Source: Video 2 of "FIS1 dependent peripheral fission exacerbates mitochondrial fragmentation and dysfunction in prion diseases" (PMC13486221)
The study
The authors expose cultured mouse neuroblastoma (N2a) cells to PrP 106-126, a neurotoxic prion protein fragment (100 µM), and film living cells to test how mitochondrial dynamics are affected. In some experiments they also change the levels or activity of proteins thought to act on mitochondria.

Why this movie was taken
It appears to belong to the live-cell time-lapse series of mitochondria stained with Mito-Tracker Green (green, labels mitochondria). It is a single-panel, cropped view on a black background, with 44 frames. Imaging was on a Zeiss LSM 880 Airyscan confocal; the methods say cells were filmed for 5 min, but the interval and the time covered by this clip are not given. No clock, label or scale bar is visible in the frames shown. The file has no caption, so it is unsure whether the cell is a control, peptide-treated or also genetically or drug manipulated.

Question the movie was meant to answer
Does the labelled mitochondrion change over the recording, and if so how, when and where along its length?

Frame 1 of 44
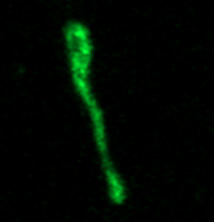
In this neuroblastoma cell, one mitochondrion lies stretched out as a continuous tubule, wide at one end, slender along its shaft and slightly bulbous at the other end. Its shape normally reflects a balance. Mitofusins and OPA1 fuse outer and inner membranes, while Drp1 assembles around sites often pre-narrowed by ER and actin and cuts the tubule. Motors on microtubules pull and position it. Fusion shares contents, and fission yields pieces that can be transported or, if damaged, cleared by mitophagy. The study asks how the PrP 106-126 fragment shifts this balance, though this cell's treatment is unknown.

MitoTracker Green accumulates in mitochondria and binds their proteins. Once loaded, it reports shape and mass better than moment-to-moment membrane potential. Here its signal runs unbroken from end to end, so the organelle appears to be still in one piece. The wide end holds weakly stained pockets inside a brighter rim, perhaps locally swollen matrix, rearranged cristae or a tubule curled on itself. The shaft is thinnest and dimmest just before the small terminal bulb, making that neck a plausible fission site. However, a neck can also come from pulling or from a recent fusion, and one frame cannot separate these.

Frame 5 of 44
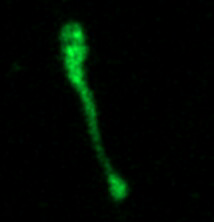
The mitochondrion drains its shaft, mainly into the wide end, while the terminal bulb rounds up. The bulb changes from an elongated taper to a compact, rounder knob, and the shaft leading into it becomes longer as a thin segment and dimmer, most clearly over the first few frames. The shaft's share of the organelle's stain falls by about a fifth and the wide end's share rises by a similar amount, while the bulb's share hardly changes. So the bulb is probably reshaping around matrix it already held, rather than filling. End-to-end length hardly changes, or shortens slightly, so simple stretching does not easily explain the thinning. Local constriction, or membrane tension favouring rounded ends, could move the matrix. In cultured neurons the inner compartment can constrict at ER contacts before Drp1 acts (PMC5472732), but nothing here labels inner membrane, ER, actin or Drp1.

Stain remains detectable along the neck, so there is no sign of fission yet. At the wide end, the large weakly stained pocket shrinks to a narrow band below the tip, while brighter material gathers nearer the shaft. This suggests internal rearrangement rather than progressive swelling, although tilting through the focal plane could contribute.

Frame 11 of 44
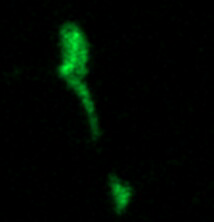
The mitochondrion divides: the thin neck gives way between frames 7 and 8, leaving a large daughter with a tail of shaft and a small daughter from the terminal bulb. The break falls about three-quarters of the way along from the wide end, where the tubule was thinnest, so the earlier neck was indeed a fission site. The gap persists and widens over the following frames, which argues for real separation rather than a dim bridge or focus loss.

Both cut ends recoil. The gap opens fastest at once, by about 5% of the original mitochondrial length per frame in frames 8–10, then slows sharply by frame 11. The shaft, nearly straight before the cut, shortens and bows, while the small daughter moves away, decelerates and becomes pointed at both ends. A fast start that dies away fits release of a tubule held under tension better than steady towing by a motor. In COS-7 cells pulled-out tails on bulkier mitochondria can be cut within the tubule, with DRP1/MFF and ER wrapping involved (PMC10998583). This geometry is similar, although the tail's formation was not filmed and Drp1 is unlabelled. The large daughter's body fills more evenly and broadens, and stain concentrates in a knob beside the shaft's base, perhaps retracted shaft material or a fold.

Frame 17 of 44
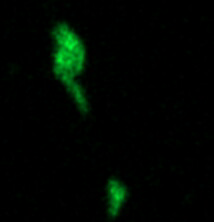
The large daughter is drawing its severed tail back into its body. The tail shortens by more than a third, retreating a little in each frame while its base hardly moves, and the gap grows from about a fifth to nearly two-fifths of the original mitochondrial length. The tail does not bead or brighten as it shrinks. Since the cut, the large daughter's total stain has held roughly steady relative to the small daughter's while the tail's share of it has fallen, so matrix is probably flowing into the body rather than merely leaving focus. Membrane tension that favours a compact shape could drive this, and a motor or cytoskeletal pull toward the body is also possible.

The body absorbs its side knob: stain there spreads into a band across the base around frames 14–15, then disperses by frame 17, leaving a broader, teardrop-shaped body. This fits a fold or retracted material smoothing out.

The small daughter barely moves and blunts its end facing the cut, so tail retraction now does most of the separating. Neither daughter visibly divides again or rejoins.

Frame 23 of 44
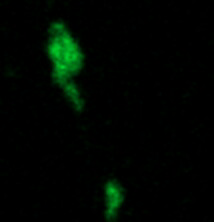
The large daughter's tail has nearly stopped retracting. Its tip holds almost the same place from frame 19 onward, so the gap to the small daughter grows little. If membrane tension drew the tail in earlier, that force now seems spent or balanced, perhaps by microtubule or ER attachments, or by cristae and membrane curvature that stabilise a thin tubule. My earlier picture of tension favouring a compact shape is therefore incomplete.

The body instead remodels without clear growth. Its far end narrows into a small, dimmer nub, while its base draws out toward the tail by frames 22–23, turning the teardrop into more of a spindle. A bright patch at one flank peaks around frame 18 and then blends into the surrounding stain, probably through shifting cristae or folds, although rotation could do the same.

The small daughter stays compact and nearly in place, with no sign of sustained transport, refusion or clearance. Neither daughter visibly divides again.

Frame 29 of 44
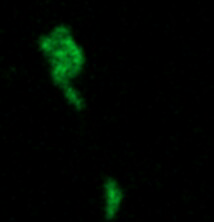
The large daughter pushes a small protrusion from its flank, near the end opposite the tail. A corner forms there by frames 24–25 and becomes a distinct, well-stained knob by frames 28–29, while the neighbouring end nub draws back slightly and broadens. A local pull by a motor or an ER or cytoskeletal contact could raise such a knob, as could a curled tubule unfolding. It remains joined to the body, so it is not yet a bud or a second fission. The spindle shape I described was therefore only transient.

The body also spreads: its footprint grows by roughly a tenth and its stain thins more than the small daughter's, while the ratio of total stain between the two daughters stays about the same. Both fade together, probably by bleaching, so the same matrix seems to occupy a wider outline. Flattening, unfolding or rotation would do this, and mild swelling cannot be excluded. Weak pockets appear between brighter strands from frame 27, perhaps as cristae or folds rearrange, though noise grows as signal falls.

The tail swings slightly but keeps nearly the same length, supporting a stabilised tubule. The small daughter stays in place, and the two remain separate.

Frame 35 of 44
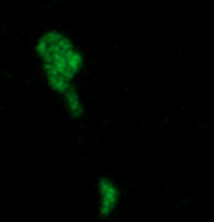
The large daughter takes its flank knob back into the body in two steps. The cleft between knob and end nub closes over frames 30–31, making one broad rounded lobe that still overhangs the flank; then the flank below it fills by frames 34–35, leaving a broad wedge that tapers toward the tail. The knob therefore was not an early bud or second fission, and a transient pull or fold that relaxed fits better. The footprint stays wide, so the organelle has not yet compacted. A blunter corner forms on the opposite flank by frames 34–35, so the outline is still being reshaped, probably by shifting cytoskeletal or ER contacts, although slow rotation would look similar.

The whole large daughter also drifts slightly toward the small one. Its tail looks longest around frame 32, then the body's base extends along it and shortens the free part. The junction between them dims at frame 34, but faint stain still links them at frames 34 and 35, so it may be a narrow neck or slightly out of focus, and I would not call it a cut.

The small daughter becomes a little shorter and more crescent-shaped. The gap narrows slightly, but the daughters do not touch or refuse.

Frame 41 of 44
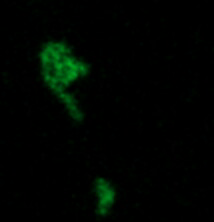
The large daughter draws out a second arm: the corner on its flank grows into a blunt projection over frames 36–39, then holds through frame 41. As it extends, the far end pulls in and the body becomes shorter and more angular. The footprint shrinks slightly, so material is probably being redistributed into the arm rather than the organelle growing. A motor, or an ER or cytoskeletal contact, could be pulling there, although rotation bringing a folded lobe into view would look similar. Like the earlier knob it may be transient, and it has no constricted neck to suggest budding.

The tail stays joined to the body by continuous stain in frames 37–40, so the dim junction at frames 34–35 was not a second cut. The free tail lengthens modestly as the body narrows at its base, and its tip edges toward the small daughter. Tail retraction may therefore be partly reversible, but much of the added length could simply be tapering body newly counted as tail.

The small daughter keeps its crescent shape and shifts only slightly. A clear gap remains, with no refusion.

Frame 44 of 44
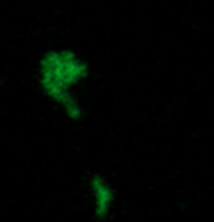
The large daughter keeps compacting: its far end draws in toward the tail over frames 41–44, leaving a shorter, rounder, lobed body. The flank arm persists, so it lasts longer than I expected, though it stays small. It looks narrower at frame 43 but broadly joined again at 44, so there is no sign of a second fission. The tail kinks at frame 43, then its base merges with the body and the free part shortens to a slightly knobbed tip. This reshaping probably reflects membrane tension working against cytoskeletal or ER attachments, though rotation could contribute.

The small daughter becomes slimmer and slightly longer but stays nearly in place, and the gap remains open.

Overall, this mitochondrion divides once, unequally, at a pre-narrowed neck early in the clip, and its daughters neither refuse nor visibly divide again. With the treatment unknown and Drp1 unlabelled, this single division cannot show whether PrP 106-126 promoted it.

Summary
A mitochondrion's form depends on the balance of fusion (mitofusins, OPA1), Drp1-driven fission, membrane tension, and pulling by motors or contacts. MitoTracker Green shows here how one mitochondrion's shape and stain distribution change; no machinery is labelled.

In frames 1–7 the mitochondrion is one tubule. Its shaft thins and dims, mainly as matrix shifts into the wide end, while the terminal bulb rounds up. Between frames 7 and 8 the neck gives way, leaving a large daughter with a tail and a small one. The cut ends recoil at once. Through about frame 19 the large daughter then draws in its tail, and afterwards holds a short stub. From frame 24 to the end it keeps reshaping: a flank knob rises and merges back by about frame 34, the body spreads by roughly a tenth around frames 29–36, and a second arm grows over frames 36–39 and persists while the body compacts into a shorter, lobed form. The small daughter shifts only modestly and ends slimmer. The daughters do not refuse, and no second division is visible. Frames cannot be converted to seconds.

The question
Yes, the mitochondrion changes. It divides once, between frames 7 and 8, about three-quarters of the way from its wide end, where it was already narrowest in frame 1. Frame 11 shows the open gap; frames 23, 35 and 44 show that it lasts. Afterwards the large daughter shortens and becomes lobed, mainly by tail retraction through frame 19 and body remodelling later.

The movie answers whether, when and where clearly, though a very thin membrane link could escape a matrix-type stain. How is answered only partly: constriction precedes separation and recoil follows it, but their causes are unseen. In other work, PrP 106-126 raises mitochondrial Drp1 and fragments mitochondria in N2a cells (PMC5771399). Without known treatment or a control, one division here says nothing about that effect; the study's other clip opened alongside also shows a division, with its condition equally unknown.

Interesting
First, the division cuts a thin tail on a bulkier body, and the ends recoil. In COS-7 cells, tails drawn out by tensile force can be cut this way, with DRP1/MFF and ER involved; the fragments may lack mitochondrial DNA, and most of those that lack it later fuse with other mitochondria (PMC10998583). Fission near one end is otherwise linked to mitophagy and midzone fission to biogenesis (cited in the same paper). I favour tension with moderate confidence, but the tail's origin was not filmed and the small daughter's fate is open. Nucleoid, TMRM, lysosome and LC3 markers, followed for longer, would show what it contains and becomes.

Second, the neck empties before it breaks. I am fairly confident of the thinning but not of its cause. Inner-compartment constriction, which in neurons can precede division independently of Drp1 (PMC5472732), ER or actin squeezing, or tension could all do it. Imaging Drp1, ER and an outer-membrane marker together would give the order and confirm complete scission.

Third, the retracting tail appears to return its stain to the body, then stalls, and the body goes on to spread and recompact. Total stain stays in roughly the same proportion between daughters, so the spreading looks like reversible flattening, unfolding or rotation rather than lasting swelling. Stalling could mean tension is opposed by ER or cytoskeletal attachments. Confidence is moderate for the stall and low for the cause. Fast z-stacks with microtubule and ER labels, plus nocodazole, would separate these.

